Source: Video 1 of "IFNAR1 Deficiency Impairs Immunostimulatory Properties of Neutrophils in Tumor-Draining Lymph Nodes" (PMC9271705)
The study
The authors implant MOPC mouse oropharyngeal carcinoma cells under the flank skin of mice with or without the type I interferon receptor (Ifnar1-/-), and study neutrophils and T cells in the tumor-draining lymph nodes before metastasis.

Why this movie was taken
It belongs to the live imaging of neutrophil/T-cell contacts. The surgically exposed inguinal lymph node of an anaesthetised Catchup IVM-red mouse is filmed by two-photon microscopy, day 14 after tumor injection in tumor-bearing animals. Red: neutrophils (tdTomato). Green: T cells, labelled by intravenous FITC anti-CD3 antibody 30 min before imaging. Grey: lymph node structure (second harmonic generation in the methods, autofluorescence in the figure legend). Yellow is not explained. Single view, 3D rendering. The file has no descriptive caption; by order it is probably the wild-type tumor-bearing mouse, but genotype and tumor status are unsure. Contacts were counted over 15 min; frame interval and scale are not given, and no clock is visible in the first and last frames.

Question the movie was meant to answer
How do neutrophils move in the lymph node, and do they come into contact with T cells?

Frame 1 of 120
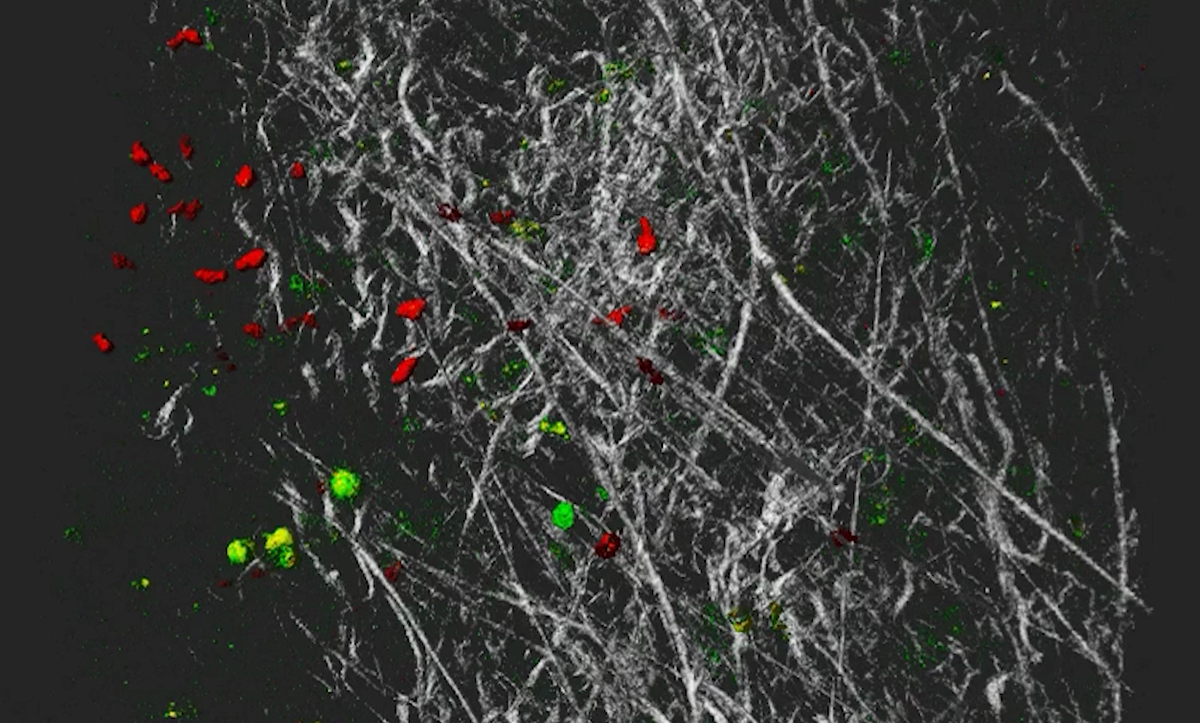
The tumor-draining lymph node's outer region, probably its capsule and the tissue just beneath, is seen through its collagen scaffold: thick straight bundles crossing a meshwork of finer, wavy fibres. In lymph nodes generally, T cells enter from blood through high endothelial venules and crawl along stromal networks scanning antigen-presenting cells. Neutrophils are scarce at rest, but inflammation or a tumor can recruit them through blood or lymph, and they may then stimulate or suppress T cells by secretion or direct contact. The movie probes whether they patrol here and meet T cells.

Roughly two dozen tdTomato neutrophils are already in the tissue, about two thirds gathered at the fibre-poor margin and the others scattered among the collagen. Several are elongated, one with a tapered extension, suggesting polarised, crawling cells, while others are compact; a single frame cannot show movement. Anti-CD3 marks only a few bright, round bodies and many faint specks, so most T cells are probably unlabelled or too dim to outline. The bodies with mixed signal could be autofluorescent cells or phagocytes holding antibody. One neutrophil lies about a cell's width from a round anti-CD3-positive cell, close but with no clear contact. At the margin, a small, dim tdTomato fragment lies beside the largest anti-CD3-bright body, a possible contact if that body is a T cell.

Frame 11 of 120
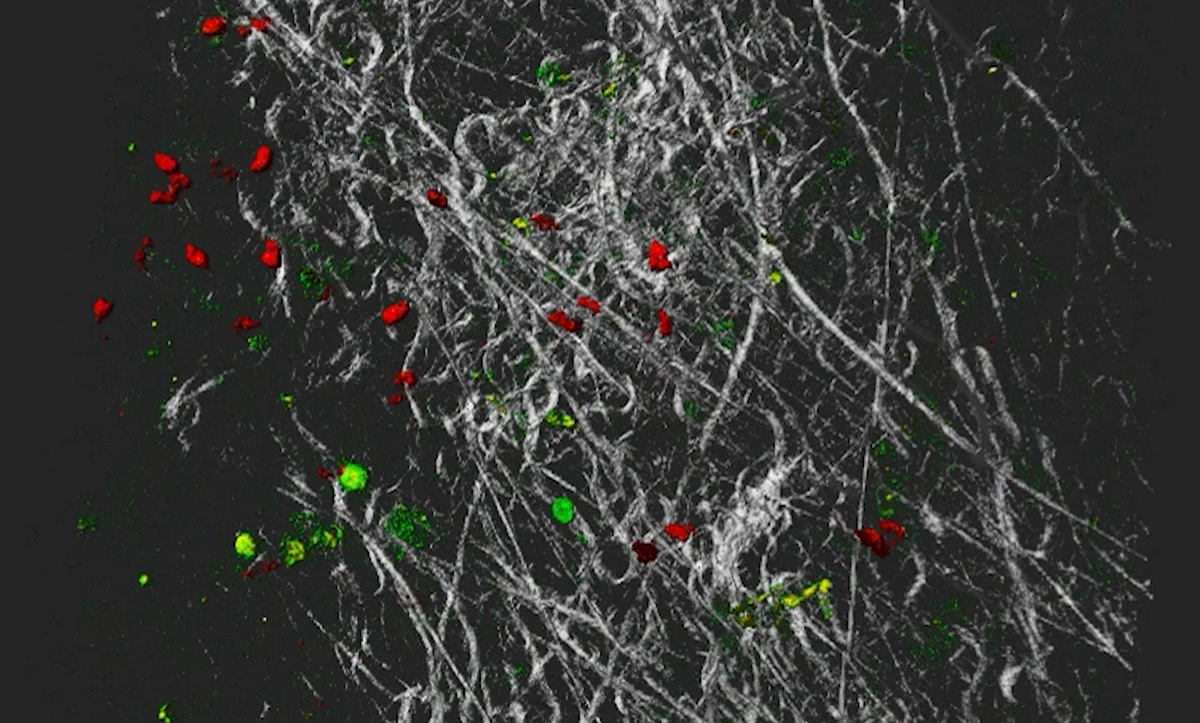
The neutrophils are probably migrating within the node, since their pattern changes while the brightest round anti-CD3-positive cells barely shift. The change comes as one jump after a held image, so paths and speeds cannot be read. Curled fibres also appear in the collagen, too abruptly for matrix remodelling; the tissue or imaged depth probably shifted, which could make some neutrophils seem to arrive or vanish.

One neutrophil among the fibres loses its tapered extension and becomes compact and lobed, consistent with the shape cycling of a crawling cell, though a change in depth could contribute. Near the isolated T cell, the closest neutrophil now lies farther away, roughly three cell widths off, with a second beside it. If it is the same cell, it passed by without engaging. At the fibre-poor margin, the small tdTomato fragment beside the large anti-CD3-bright body now overlaps that body's edge. It may be part of a neutrophil reaching the body from another depth, but whether the body is a T cell is uncertain.

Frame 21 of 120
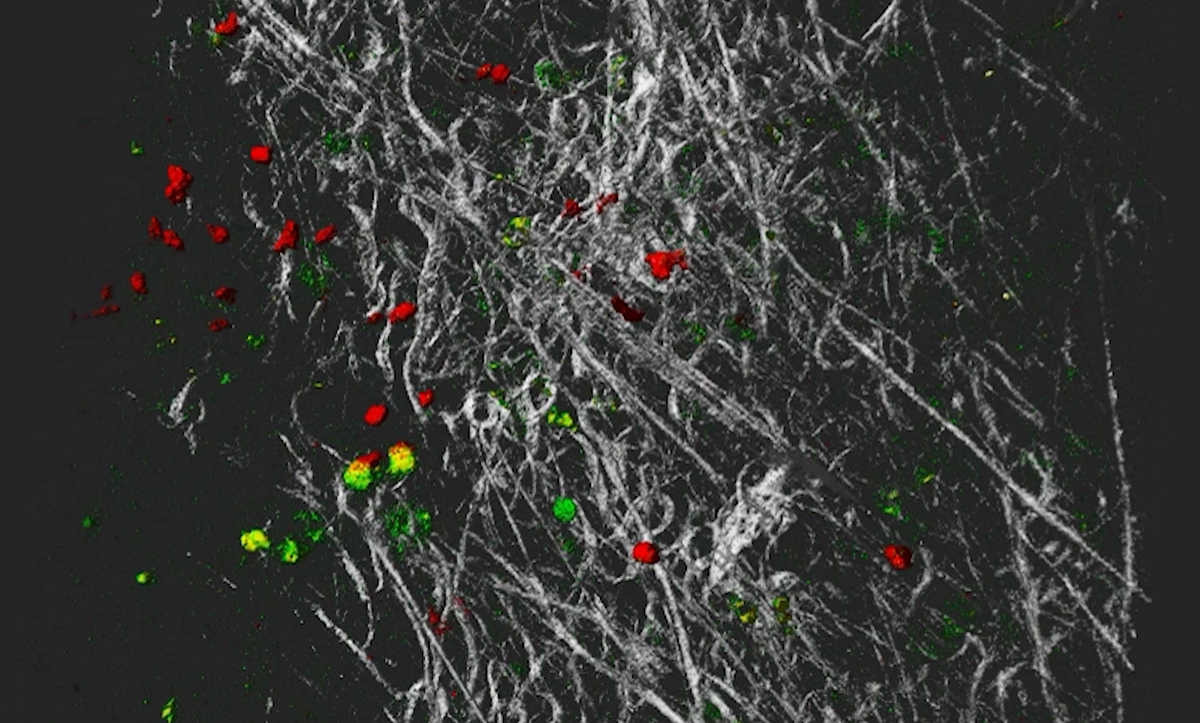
Neutrophils now lie against anti-CD3-bright bodies at the fibre-poor margin, the best candidate contact so far. The large body that had only a small tdTomato fragment beside it now carries a broader tdTomato cap and mixed signal. A second capped, mixed body has appeared next to it, with two more neutrophils close by. They may be neutrophils pressed onto T cells, but overlap in depth, or neutrophils or phagocytes that bound or engulfed antibody (for example through Fc receptors), would look similar. Whether the contact lasts will help decide.

The isolated round anti-CD3-positive cell stays put and unengaged, unlike the rapid crawling typical of lymph node T cells. It may be arrested, perhaps by the antibody itself, or not a healthy T cell. Of the two neutrophils near it, one is left, now rounded. The neutrophil among the fibres has spread into several lobes without going far, suggesting local probing.

The collagen pattern shifts again in one jump, so some arrivals and losses may reflect a change of depth.

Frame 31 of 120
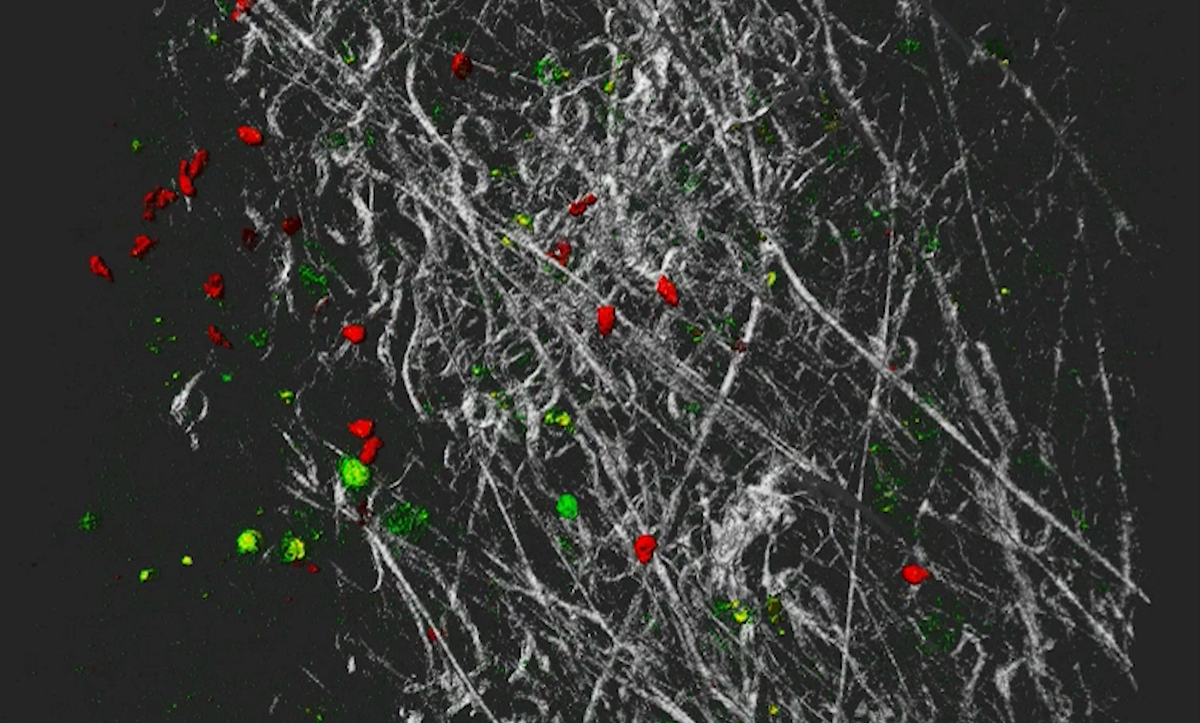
Contact at the fibre-poor margin looks brief: the large anti-CD3-bright body stays put but loses its tdTomato cap and most of its mixed signal, while two distinct neutrophils sit just beside it, the nearer almost touching. This favours a neutrophil lying against or over the body and then moving off, and weakens my suggestion that this body was itself a neutrophil that had engulfed antibody. Overlap in depth remains possible. The second mixed body is gone, and whether it separated, moved or left the imaged depth is unclear. Two smaller bodies nearby still carry mixed signal, so antibody-bearing phagocytes or autofluorescent cells are not excluded there.

The neutrophil among the fibres has probably pulled in its lobes, becoming compact and slightly elongated after a short displacement. The rounded one near the isolated anti-CD3-positive cell hardly moves, and the two remain apart, so neutrophil motility is uneven. Long straight fibres appear abruptly, again suggesting a depth shift.

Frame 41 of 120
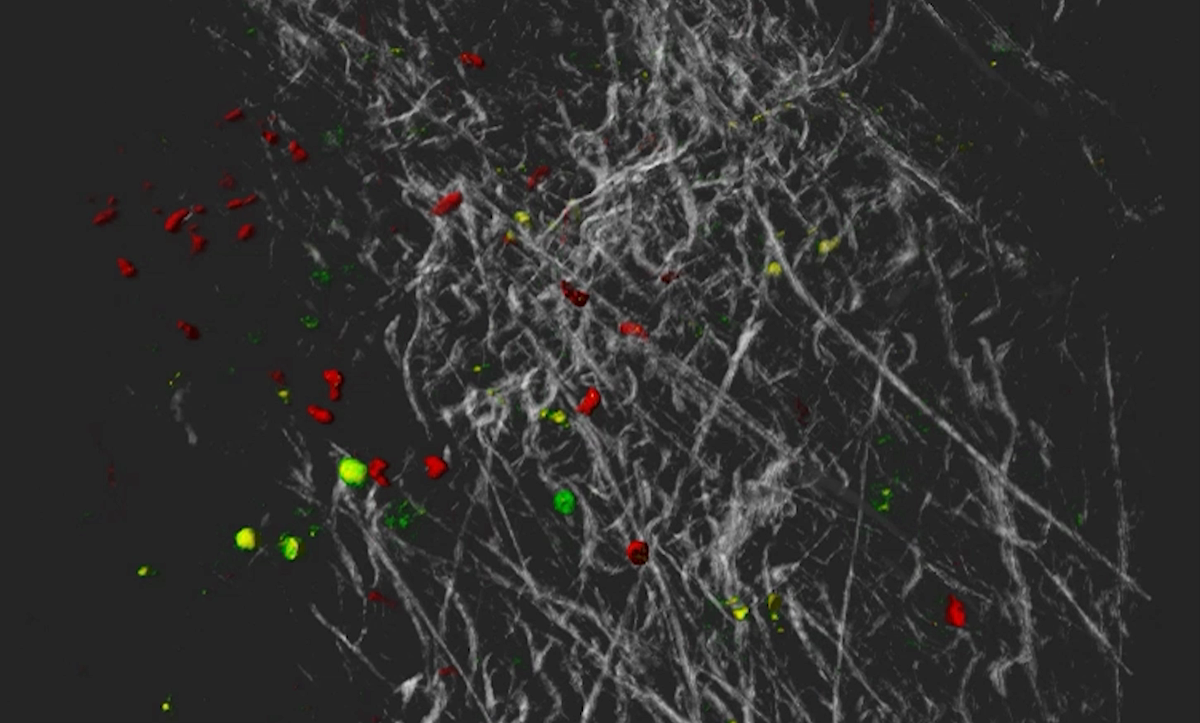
Neutrophils keep rearranging around anti-CD3-bright bodies that stay in place. At the fibre-poor margin, the pair above the large body has given way to one neutrophil close to its side, another farther along, and two more above. This fits serial, short visits, but the single jump prevents matching individuals, and the nearest neutrophil may not touch the body.

The large body regains mixed signal without a tdTomato cap, and mixed bodies elsewhere gain it at the same moment while collagen and faint anti-CD3 specks dim. A shared change in signal or display balance is therefore likelier than something happening to each body, and it weakens my reading that loss of mixed signal meant a neutrophil had moved off. The isolated anti-CD3-positive cell gains none, so the other bodies probably carry real signal in the tdTomato channel, as autofluorescent cells or antibody-bearing phagocytes would. That makes the isolated cell the better T cell candidate, yet it remains stationary and unengaged.

The rounded neutrophil near it still barely moves, while one among the distant straight fibres has elongated and moved about two cell widths farther. A neutrophil there had already shifted the same way in the two previous views; if it is one cell, it is crawling persistently in one direction.

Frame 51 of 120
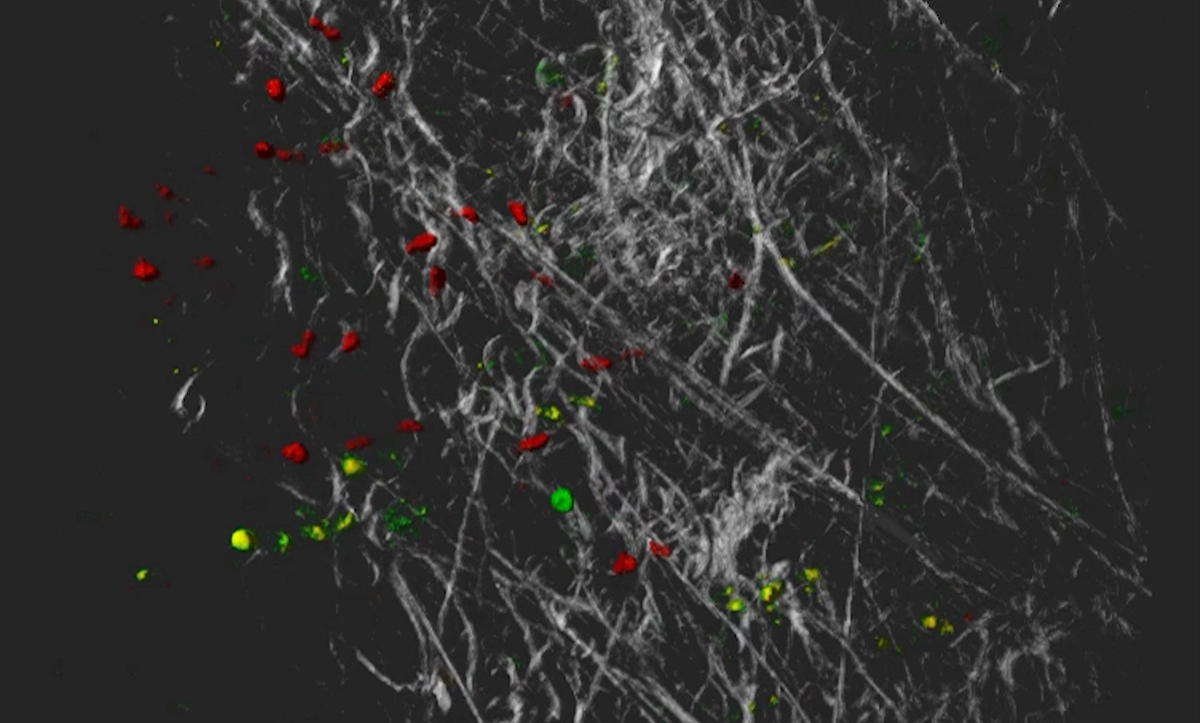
Neutrophils keep redistributing while the best T cell candidate remains in place. The isolated round anti-CD3-positive cell barely shifts, and a smooth, elongated neutrophil now lies about two cell widths away. This may be the neutrophil from among the fibres, which would have crawled a few cell lengths closer, but the single jump cannot confirm identity. The long-rounded neutrophil on the other side has become irregular and shifted slightly, with a second beside it. No neutrophil touches the T cell, so proximity is not yet contact.

At the fibre-poor margin, the large mixed body shrinks to a small remnant and the neutrophil beside it is gone; others lie nearby, again consistent with no lasting contact. A thick collagen bundle appears at the same time, so the large body has probably moved partly out of the imaged depth rather than been consumed. Depth may likewise explain the loss of the distant neutrophil and the new mixed fragments near its former position, although antibody-bearing phagocytes or debris remain possible.

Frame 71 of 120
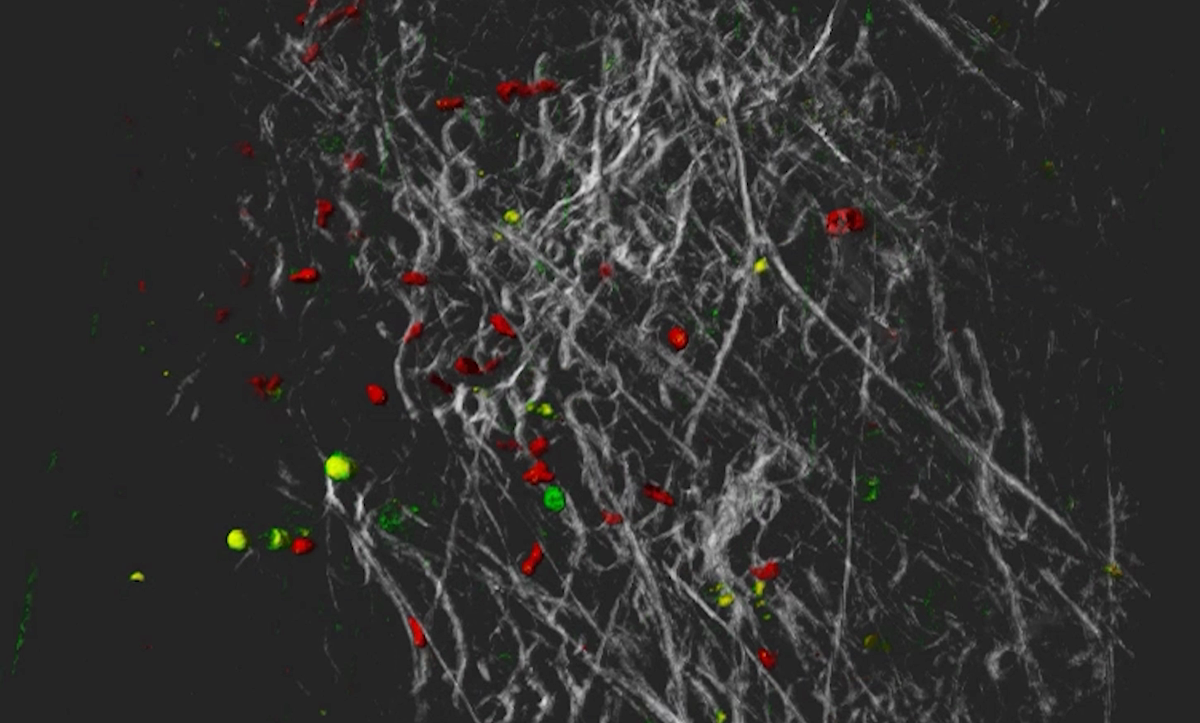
Neutrophils have now reached the isolated round anti-CD3-positive cell, giving the clearest candidate contacts so far. At frame 61, two abut it from opposite sides and a third lies about half a cell width away, with a short chain of others just beyond. By frame 71 the ones on the far side are gone, and an irregular, lobed neutrophil sits just off the T cell, a narrow gap away, with another directly behind. The T cell barely moves, so the neutrophils probably came to it, and the changing arrangement suggests brief, successive contacts rather than one stable pairing. Touching membranes and any effect on the T cell cannot be established here.

The approach is part of a wider change at frame 61: neutrophils at the fibre-poor margin fall by about half while those among the collagen rise by about half. Many may have moved inward together, following a chemoattractant or shared routes through the fibres, although the collagen pattern has changed again and depth could account for some of it. Whether the T cell itself attracts them is unknown.

At the margin, the large mixed body is full-sized again without a neutrophil against it, supporting a depth shift over consumption. One neutrophil now nearly touches a smaller mixed body nearby.

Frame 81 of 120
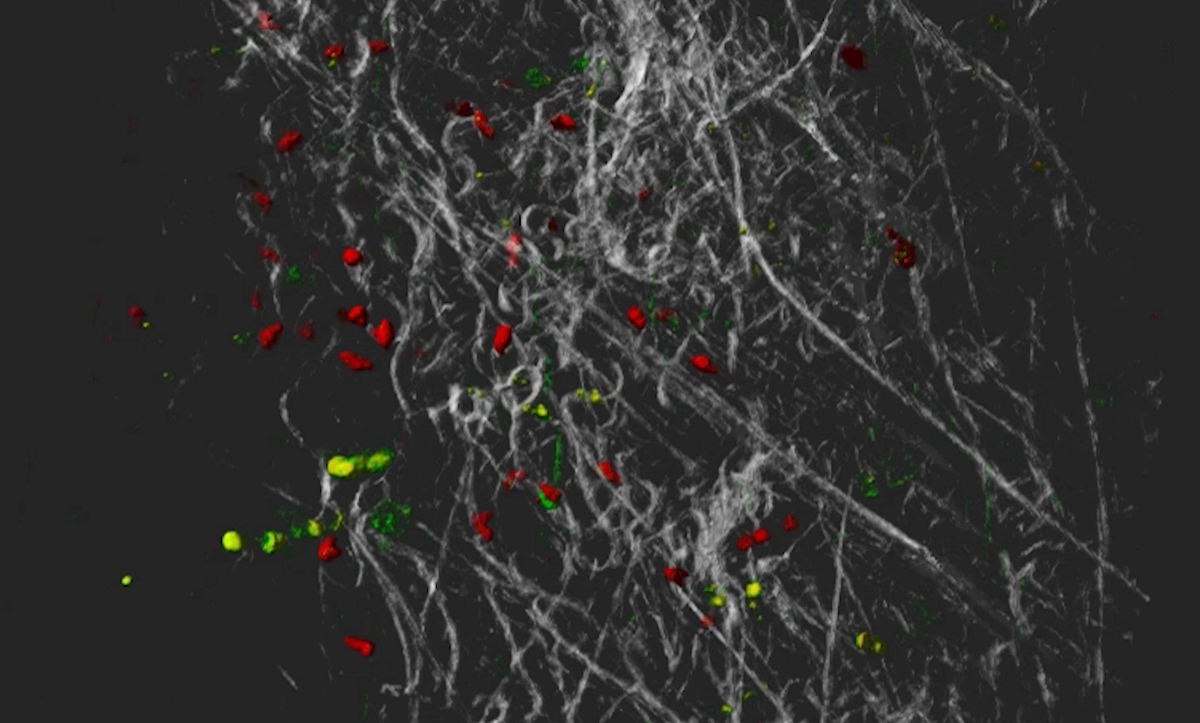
A neutrophil now lies over the isolated anti-CD3-positive cell, hiding much of it and leaving only a rim of anti-CD3 signal. This is the closest pairing so far, although I can't tell whether it is the neutrophil that sat just off the cell before. The T cell has hardly moved, so the neutrophil probably crawled onto it. Overlap in depth remains possible, and the smaller anti-CD3 area need not mean damage or engulfment. A thin anti-CD3 streak rising from the T cell has parallels elsewhere in the tissue, so it is unlikely to be a cell process. The second neutrophil in the former chain is no longer directly behind, while others lie a few cell widths away, so the neighbours keep exchanging around a stationary cell.

At the fibre-poor margin, several compact neutrophils now form a loose group without an obvious T cell at its centre, perhaps from shared guidance or chance crossing of paths. The large mixed body gains an adjoining anti-CD3-bright body with no neutrophil against it, so mixed signal still does not indicate contact. This neighbour lies about where a second capped body showed at frame 21, so it is probably a resident body that has come back into the imaged depth rather than a new arrival.

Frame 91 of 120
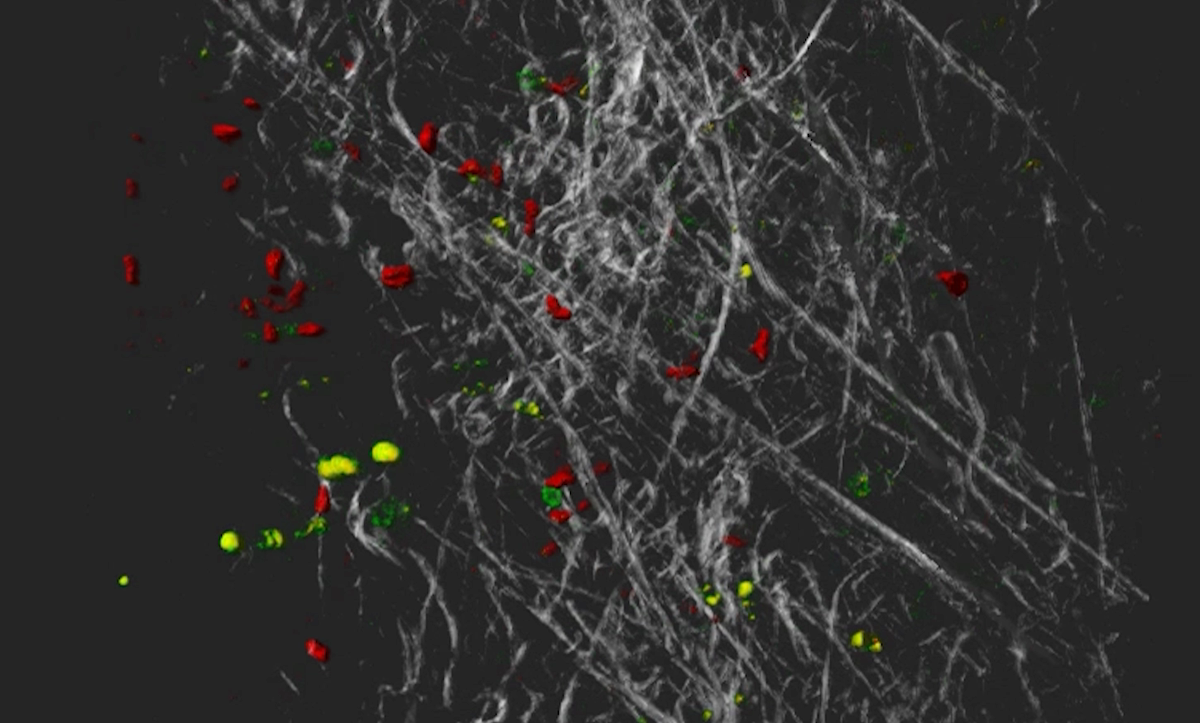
The isolated anti-CD3-positive cell is again almost fully exposed in the same place, so the neutrophil over it has slid off or was only overlapping it in depth; nothing suggests the T cell was damaged or engulfed. Neutrophils still surround it. An irregular one abuts and partly covers one side, a smaller one lies against the other, and two or three more sit within a cell width or two. The stationary cell has therefore kept close neutrophil company since frame 61 while their arrangement changed, which favours repeated contacts over one fixed pair. Local attraction or a shared crawling route could explain this.

At the fibre-poor margin, neutrophils now form their tightest group yet: about six or seven lie within a few cell widths of one another, around faint anti-CD3 specks and farther from the collagen than the loose group before. The earlier group may have moved and drawn together, or different cells may have converged; the jump hides which. Such a cluster could be a small swarm or a chance crossing of paths.

An elongated neutrophil reaches toward the large mixed body, perhaps touching it. That body is now two-lobed, while its former neighbour stands apart with strong mixed signal and no neutrophil against it, again arguing that this signal does not report contact. The collagen pattern shifts again, so depth has probably changed.

